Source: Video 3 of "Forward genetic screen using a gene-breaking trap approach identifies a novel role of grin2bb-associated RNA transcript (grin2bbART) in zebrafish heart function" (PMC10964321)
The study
The authors use a gene-breaking transposon (pGBT-PX) to make random insertions in zebrafish, and examine the heart in one insertion line and in its siblings.

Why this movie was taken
Probably as the normal reference for the 2-day-old hearts of this line. The frames are labelled "NORMAL 48 HPF pX 24F2": a 48 hours post fertilization embryo, with "pX 24F2" probably the line and generation. The exact genotype is not given. It is a single panel. The red-orange signal is probably RFP driven by the heart-specific myl7 promoter, which marks the heart. Printed letters: A, atrium; V, ventricle; O and IN are not explained, probably the outflow and inflow ends. Frame interval, playback speed and scale are not given.

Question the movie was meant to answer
What do the shape, chamber size and movement of the heart look like in an embryo labelled normal at this stage?

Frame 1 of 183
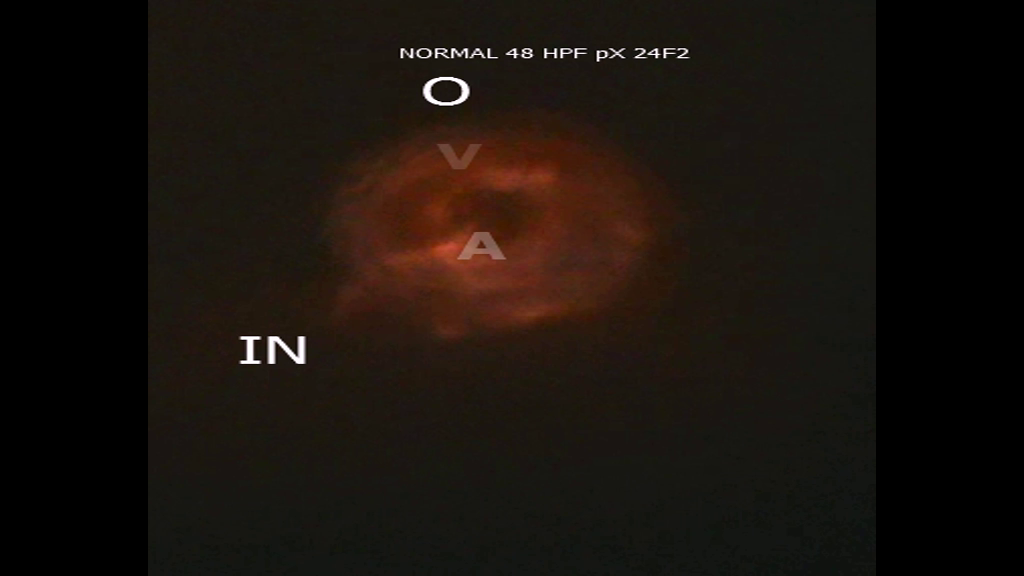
The heart of a 2-day-old zebrafish embryo is a looped tube with two chambers, and its muscle wall is probably what the RFP shows here, if myl7 drives the reporter in cardiomyocytes. From other work, this wall is about one cell thick at this age and surrounds an endocardial lining, which carries no myl7 signal. Pacemaker cells at the inflow end start each beat. Calcium-triggered contraction sweeps the atrium, pauses at the atrioventricular canal, then crosses the ventricle, pushing blood toward the outflow tract. By 48 hours, looping has normally brought the ventricle beside the atrium.

The labelled chambers lie close together and overlap in this view, which fits a looped heart rather than a straight tube. The myocardium encloses dim hollows, probably blood-filled lumen, since blood lacks the reporter. Brighter streaks near both labels are probably wall seen edge-on or folded, perhaps near the canal, although out-of-focus light blurs the boundary between chambers. A fainter extension toward IN may be the inflow end of the atrium.

One frame cannot tell which chamber is filling or emptying. The movie should show whether the chambers alternate, and so give a baseline of shape, size and motion for comparing hearts in this insertion line.

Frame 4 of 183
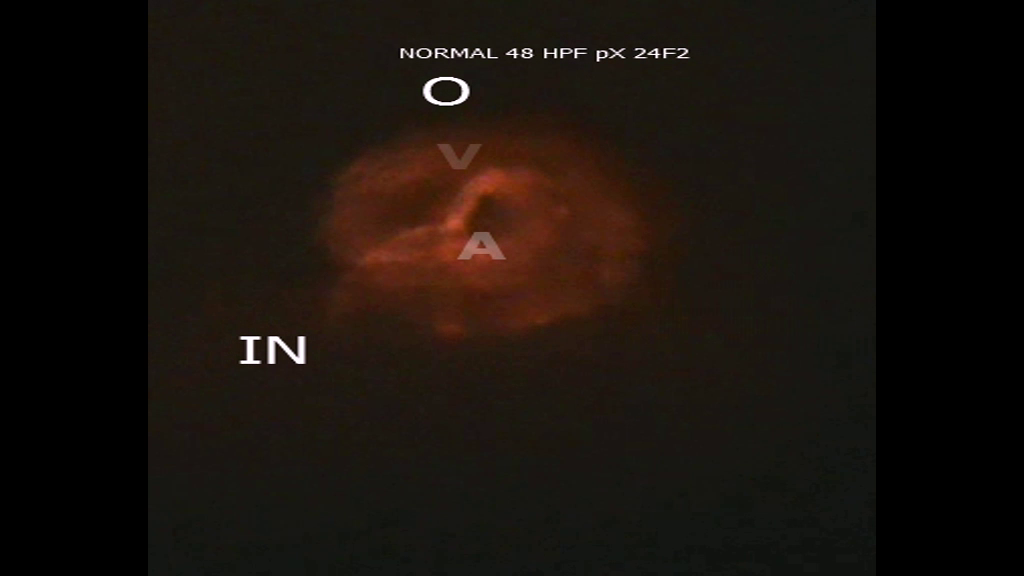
The heart is in mid-beat, and one compartment narrows while its neighbour opens, which fits blood passing between chambers. The hollow just above the A label shrinks to a slit and the curved myocardium beside it draws inward. Meanwhile the hollow on the inflow-facing side of the V label becomes wider and clearer, and its outer wall moves slightly outward. The simplest reading is atrial contraction filling a relaxed ventricle, but the chambers overlap and blood flow is not visible, so the phase assignment is provisional.

The two streaks noted earlier now join into one bent band between the hollows, so they are probably parts of the same wall, perhaps the inner curve near the atrioventricular canal. The band probably brightens as shortening cardiomyocytes thicken and the wall folds edge-on; reporter levels could not rise this quickly. The outer contour changes less than this inner region, so much of the visible motion is at the chamber boundary.

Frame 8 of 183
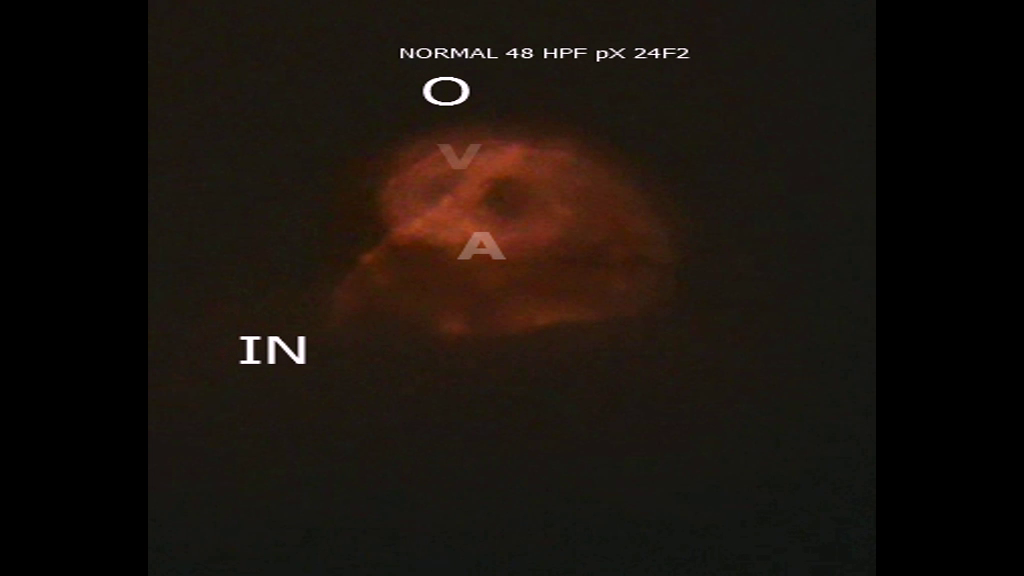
The ventricle now contracts while the atrium refills, the reverse of the phase in the last note. The ventricle's inflow-facing outer wall moves steadily inward and its hollow shrinks from a broad space to a faint remnant, which fits blood being ejected toward the outflow end, although the flow itself is not visible. Below it, the dimmer chamber bulges toward IN and on the opposite side, and its wall there becomes a clear edge, as expected of relaxed atrial myocardium stretched by returning blood.

The bent band straightens into a broad diagonal between the two hollows, probably because shortening ventricular muscle pulls and thickens this shared wall. The hollow above the A label becomes rounder and stays within the compact upper body, so it is probably not the main atrial lumen as I assumed earlier; it could be the atrioventricular canal or a ventricular recess. The reciprocal change supports alternating chambers, with the inward motion spreading over several frames rather than a sudden twitch.

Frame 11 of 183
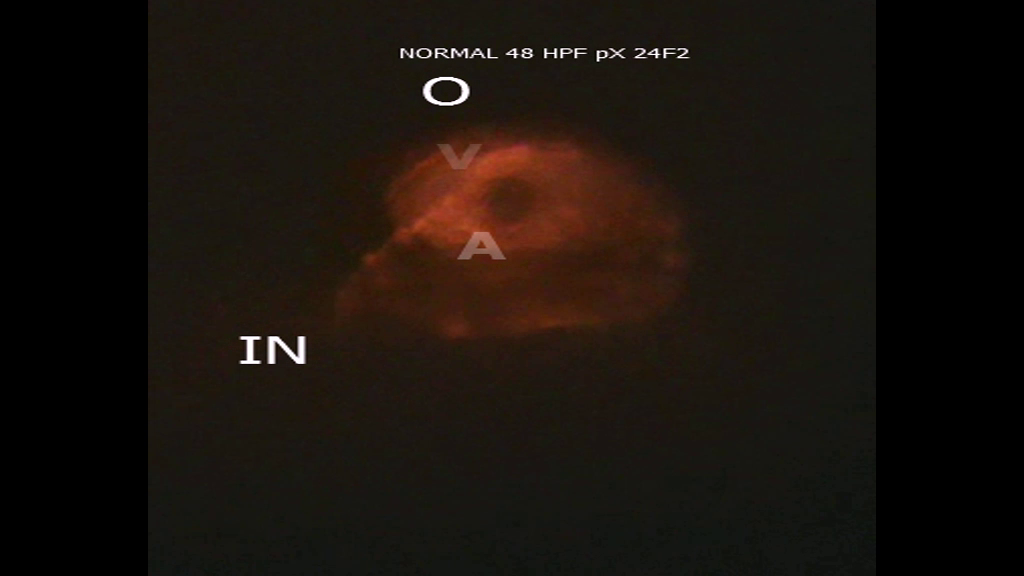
The ventricle nears the end of its contraction as the atrium approaches full stretch. The ventricle's inflow-facing wall moves in only slightly more and its hollow is now almost lost, so probably most of the blood it will eject has left. Meanwhile the dimmer atrial wall on the side away from IN bulges further out and gains a clearer edge, while its lower border barely moves. Blood returning from the veins is probably stretching the thin, relaxed muscle mainly sideways.

The hollow above the A label grows larger and rounder, with thicker-looking myocardium curving around it. It has now narrowed as the ventricle opened and widened as the ventricle emptied, so my suggestion of a ventricular recess looks weak. It could be a space continuous with the atrium, such as its funnel toward the canal, or the canal itself, although a gap between overlapping walls could look the same. Ventricular contraction does not rule out an open canal: in other work, hearts of this age have no working valve leaflets and blood runs back through the canal for about a third of each beat (PMC2773122).

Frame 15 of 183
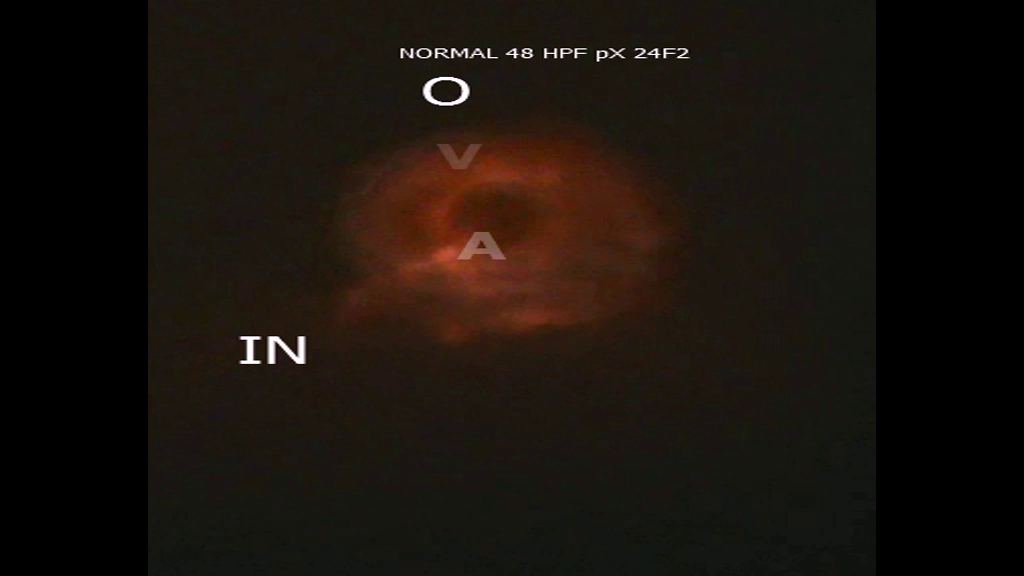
The atrium now contracts and the ventricle relaxes and fills, so the heart has returned to the phase opposite to ventricular ejection. The atrial wall nearest IN draws in first, while the ventricle is still compact, and the side away from IN loses its clear bulge only later. This order fits a beat that starts with pacemaker cells at the inflow end and spreads across the atrium. By the current frame the dim atrial space is crossed by brighter myocardium, probably wall that has shortened and folded.

The ventricle then opens quickly, its inflow-facing wall swinging about halfway back out in two frames, which fits blood arriving from the atrium. The space behind that wall is dimming, but it is not yet a separate hollow.

The hollow above the A label changes most: it fades slightly, then suddenly becomes nearly twice as large as the ventricle reopens, although the atrium is emptying. That suits an opening canal seen end-on, or ventricular lumen joined to it, better than a purely atrial space. No single reading yet fits every phase, and overlapping walls may contribute.

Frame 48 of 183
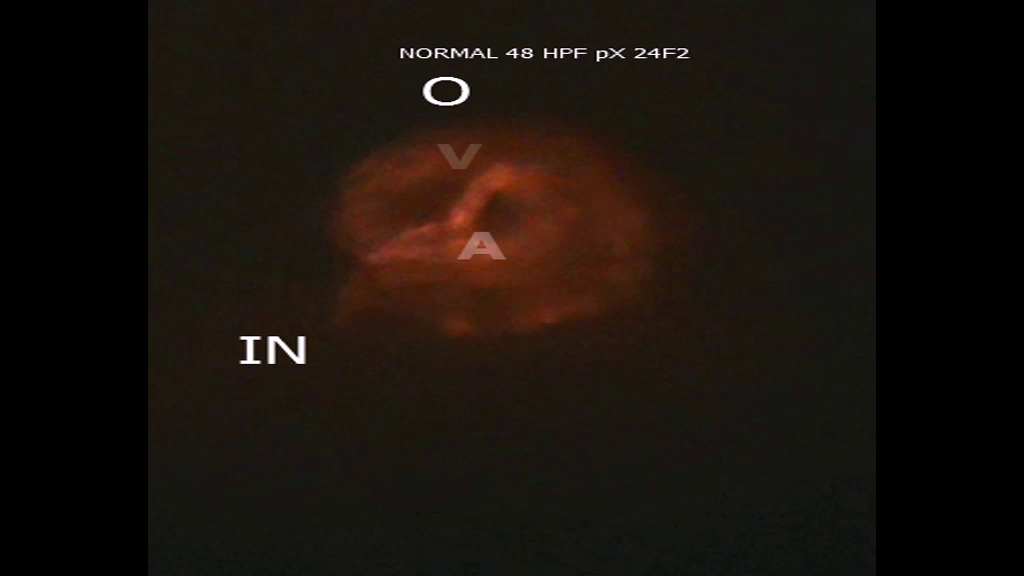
The heart keeps a regular, alternating beat, and its chambers return to almost the same shape every 14-15 frames with no lasting change in size. The current state, a ventricle just past its fullest with a bent band of myocardium beside its hollow, matches the one a beat earlier, as expected if one pacemaker drives a well-coupled muscle wall. Without a frame interval this gives no heart rate.

Within the beat, the ventricle closes over about five frames, stays compact while the atrium is broad, then reopens in about four as the atrial wall near IN draws in. No beat is dropped in the cycle shown, which fits conduction from atrium to ventricle.

The hollow above the A label is small in mid-ejection, recovers by its end, and then changes little and fades while the ventricle stays compact. It opens abruptly and is widest as the atrium contracts and the ventricle starts to refill, then narrows. A link with the atrium is therefore still plausible: blood pushed into an atrial funnel or the canal could briefly widen it, though overlapping walls remain possible.

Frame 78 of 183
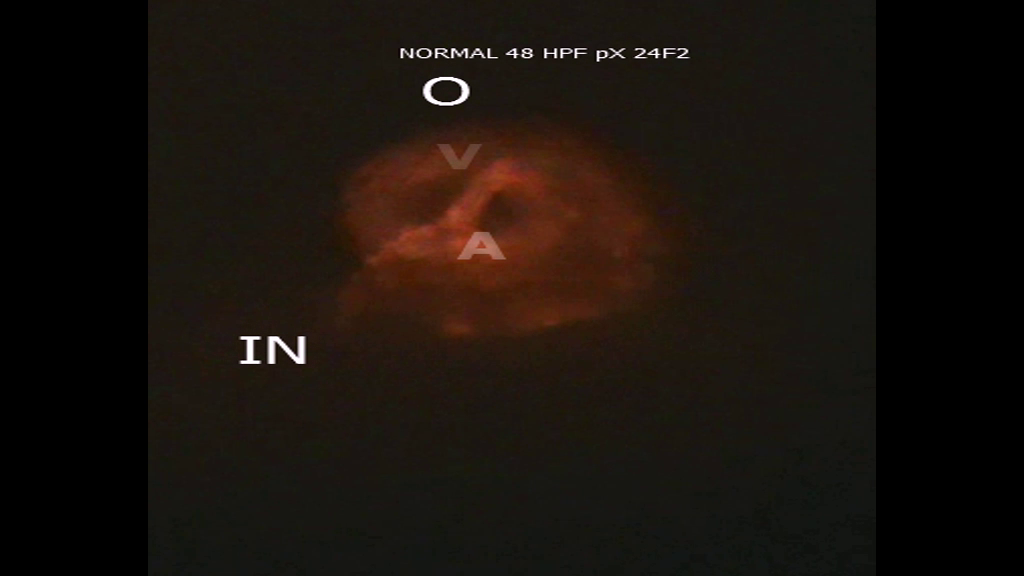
The heart keeps its steady two-chamber rhythm, and the shift from the previous state reflects a slightly later point in the beat rather than a change in the tissue. The ventricle is now beginning to contract: its inflow-facing wall has moved a little inward, and the bent band is thicker and starting to straighten. The heart had almost the same shape one beat earlier, 14 frames before, so neither chamber is progressively stretching or losing contraction. Timing this stable is consistent with an unchanged pacemaker rate and reliable conduction through the canal.

The ventricle again stays compact while the atrium is broad, then reopens rapidly as the atrial wall draws in, consistent with atrial contraction driving much of the filling. Recoil of the relaxing ventricle could contribute as well.

The hollow above the A label repeats its sequence: it fades late in the ventricle's compact phase, then opens abruptly as the atrium contracts. That suits an atrial funnel or opening canal, but a fold sliding through focus could also do this.

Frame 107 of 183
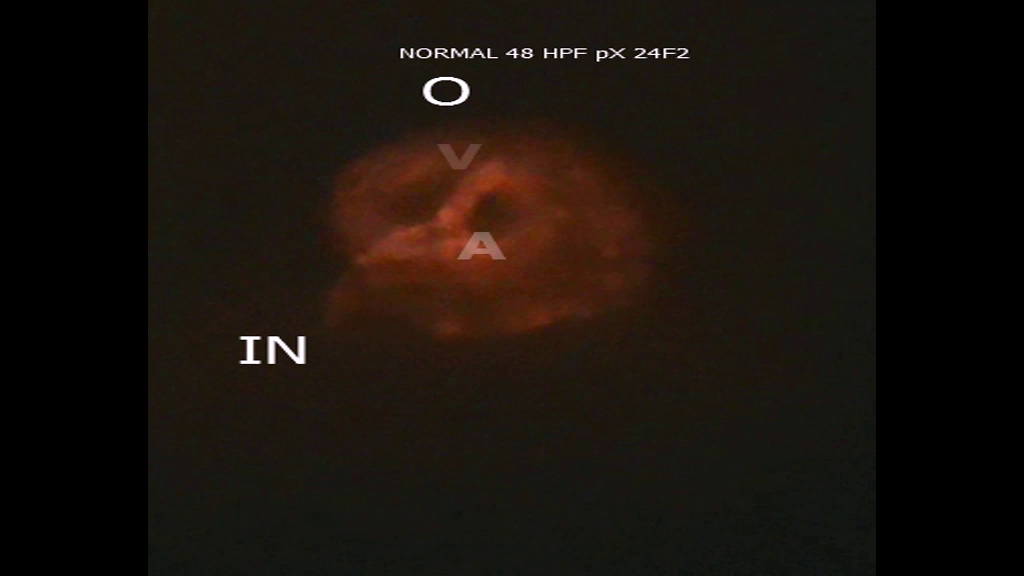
The heart still alternates its two chambers without visible weakening, and the ventricle has just passed its fullest point, slightly earlier in the beat than at the previous note. Its inflow-facing wall is about a quarter of the way through its inward stroke, against about a third then. The rest of the difference is a small shift of the whole heart, so neither chamber has changed size. Similar shapes recur after 14 to 15 frames.

In the latest beat the ventricle again closes, stays compact while the atrium is broad, then reopens within about three to five frames as the atrium narrows. The myocardial edge toward IN straightens during ventricular contraction, so the ventricle is probably pulling on the canal region, which could help stretch the atrium.

As filling starts, the hollow above the A label enlarges and seems to join the reopening ventricular space before the bent band separates them. This favours an opening canal or connected lumen, although motion blur and overlap leave that uncertain.

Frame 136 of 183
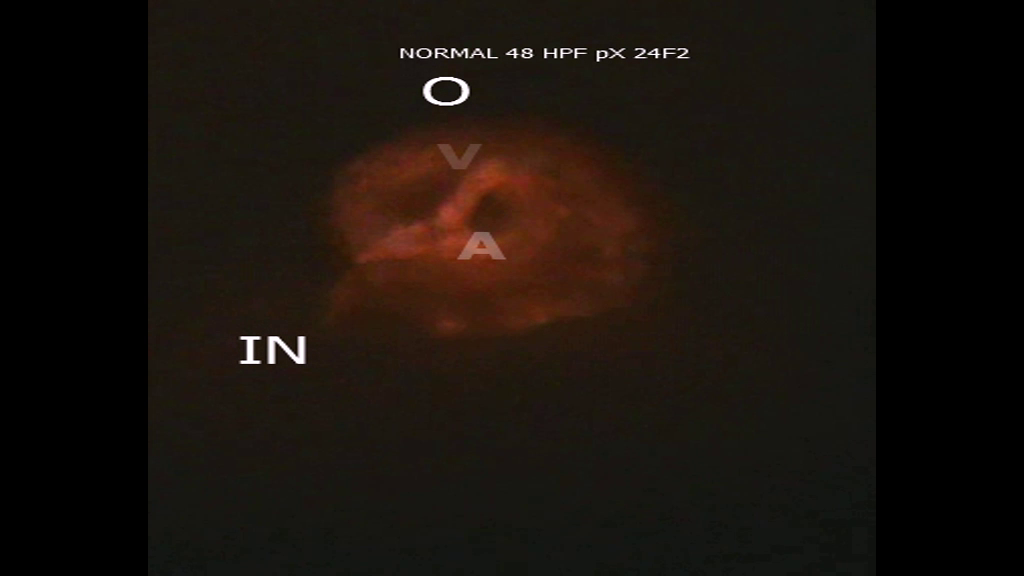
The heart has kept the same beat, with no sign of chamber enlargement or weakening: a ventricle in early contraction, joined bent band and relaxing atrium look almost as they did 29 frames earlier. That fits two beats of 14 to 15 frames, so the pacemaker and conduction to the ventricle are probably steady.

The latest beat sharpens the reading of the bent band. While the atrium is compact and the ventricle fills, the band appears as two bright pieces with a gap between the ventricular hollow and the hollow above the A label. The pieces then draw together into a continuous band as filling ends. They may be the two sides of the atrioventricular canal, open for filling and then narrowing. Such narrowing would limit backflow rather than abolish it: in other work, hearts of this age lack working valve leaflets and blood runs back through the canal for about a third of each beat (PMC2773122).

The hollow that persists while the ventricle is compact would then be the canal's mouth or a space on its atrial side, although overlapping walls could imitate this closure.

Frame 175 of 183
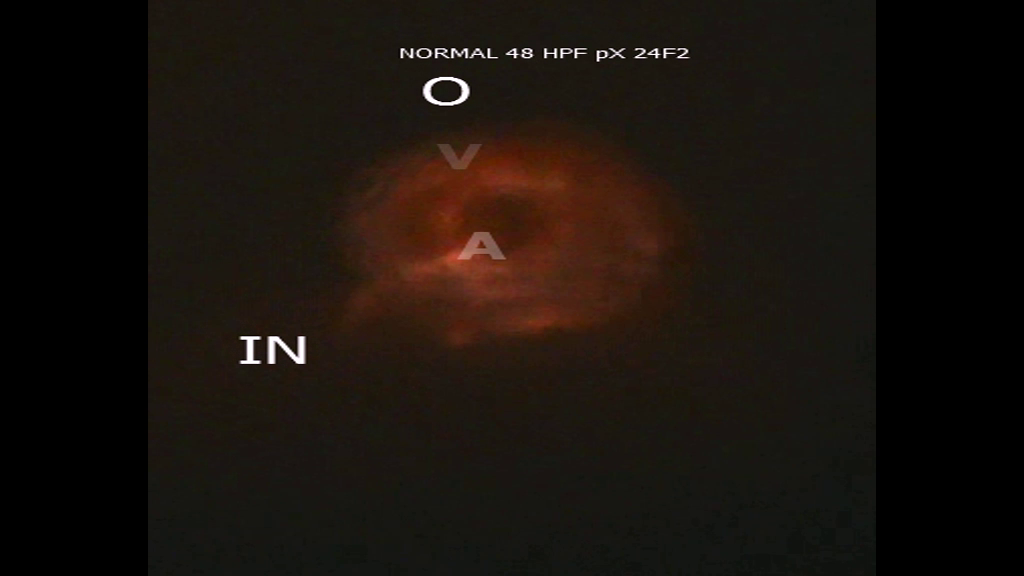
The atrium is contracting and the ventricle has begun to fill, and the heart keeps the beat seen earlier. The early-contraction shape of the previous note recurs 29 frames later, again two beats. The present state is slightly earlier in filling than its counterpart 14 frames before. Neither chamber has dilated or lost visible wall motion, so this embryo gives a stable reference, although not a measured rate or output.

The atrial wall near IN draws in while the ventricle is still compact. The ventricle's outer wall then makes most of its outward swing in two to three frames and most of its inward swing in about three, so refilling is only slightly faster than emptying. It probably combines recoil of relaxing ventricular muscle with the atrial push.

The bent band joins as the ventricle reaches its widest, only one or two frames before the outer wall clearly moves inward. If this is the canal narrowing, it could reflect canal muscle, the end of atrial emptying or the start of ventricular contraction. The ventricle contracts about five or six frames after the atrium starts to draw in. That order suits slow conduction through the canal, known from other zebrafish work (PMC4161048), though it includes the time the wave takes to cross the atrium.

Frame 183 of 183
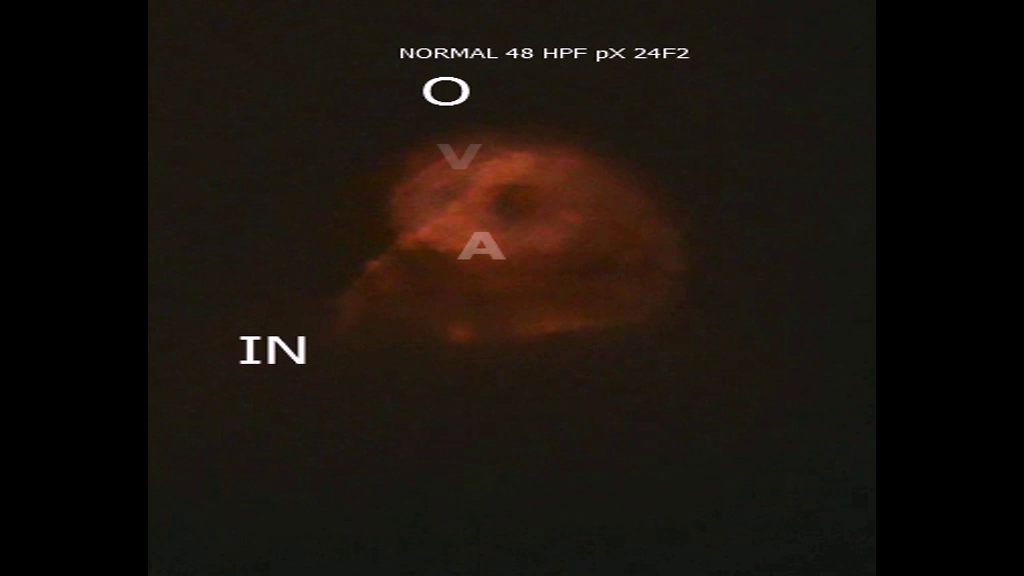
The heart completes ventricular filling and then ejects, ending with a compact ventricle and a broad, refilling atrium. The ventricle reaches full width almost at once. A bright piece of wall then appears on the outflow side of the hollow above the A label and extends into the continuous bent band before much inward motion begins, which again fits canal narrowing around the end of filling, though a fold could look similar.

The atrium starts to relax while the ventricle is still large: its space near IN opens and dims as the myocardium probably thins. The ventricle then empties most quickly, and the wall toward IN becomes a taut, straight edge. Ventricular pull therefore probably adds to atrial stretch rather than starting it.

The atrium's lower border moves little in its middle, but its end away from IN swings widely outward as the atrium refills. The middle may be tethered, or this wall may simply bend there. To the last frame, this normal-labelled heart keeps two looped chambers, vigorous wall motion and alternating contraction.

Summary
The zebrafish heart at 48 hpf pumps by alternating contraction of two looped chambers; their muscle is probably what the reporter marks. The atrium is the dimmer chamber, which fits the weaker atrial expression of this gene at 48 hpf in other work (PMC2773122), although depth could also dim it. In each beat the atrial wall near IN draws in first and the ventricle reopens, which fits atrial blood entering through the canal (around frames 11-15). The ventricle then contracts while the atrium widens, probably ejecting toward the outflow end (frames 4-11). From other work, the beat starts in the atrium and spreads slowly across the canal (PMC4161048); the movie shows the order, not the electrical activity.

The heart makes about 12.5 regular beats over 183 frames, one every 14-15 frames (mean about 14.6), with no dropped beat. The fullest ventricle recurs at, for example, frames 47, 105, 134 and 177, and the compact ventricle with a broad atrium at frames 11 and 183. The ventricle's outer wall moves through a similar distance in every beat (spread about 7%, no clear trend), while the whole heart shifts slightly. Neither chamber visibly dilates or weakens. Pacing and atrioventricular conduction were therefore probably stable, but without a frame interval there is no rate in beats per minute.

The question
The movie answers this partly. It shows shape and movement fairly well: the chambers overlap as in a looped heart, the ventricle is broad with a clear hollow at frames 47 and 134, and it is compact beside a wide, thin-looking atrium at frames 11 and 183. Movement is regular throughout. Chamber size is answered only relatively, because there is no scale and the chambers overlap in one blurred view. The heart can serve as a visual reference, but it cannot give volumes, ejection fraction or heart rate. "Normal" comes from the label; a single embryo cannot define the normal range or reveal its genotype.

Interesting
First, the hollow above the A label nearly doubles in area just as the atrium contracts and the ventricle starts to reopen, and seems to join the ventricular space before the band separates them. It could be the atrioventricular canal or its mouth, seen partly end-on. In another embryo of this line labelled normal, a similar rimmed hollow lies within the ventricle's outline, away from the dim atrium, so a purely atrial space is less likely. I am confident of the widening, but only moderately of the structure. Optical sections with an endocardial reporter would settle it. The ventricle's outer wall itself refills only slightly faster than it empties; the kymograph's sawtooth follows the bent band, not the chamber's width.

Second, the bent band becomes continuous as the ventricle reaches full width, one or two frames before its outer wall clearly moves inward. The canal may narrow around the end of filling and limit backflow, but probably does not seal: in other work, blood runs back through the canal for about a third of each beat at this age (PMC2773122). Confidence is low, since a fold passing through focus could look the same. Imaging endocardial and myocardial reporters together with flow would test it.

Third, the middle of the atrium's lower border barely moves while its end away from IN swings widely, and the wall toward IN tightens as the ventricle empties. The atrium may be tethered there, with ventricular pull helping it fill. Confidence is moderate for the motion and low for the mechanism. Three-dimensional wall tracking and local laser cutting of attachments could test this.

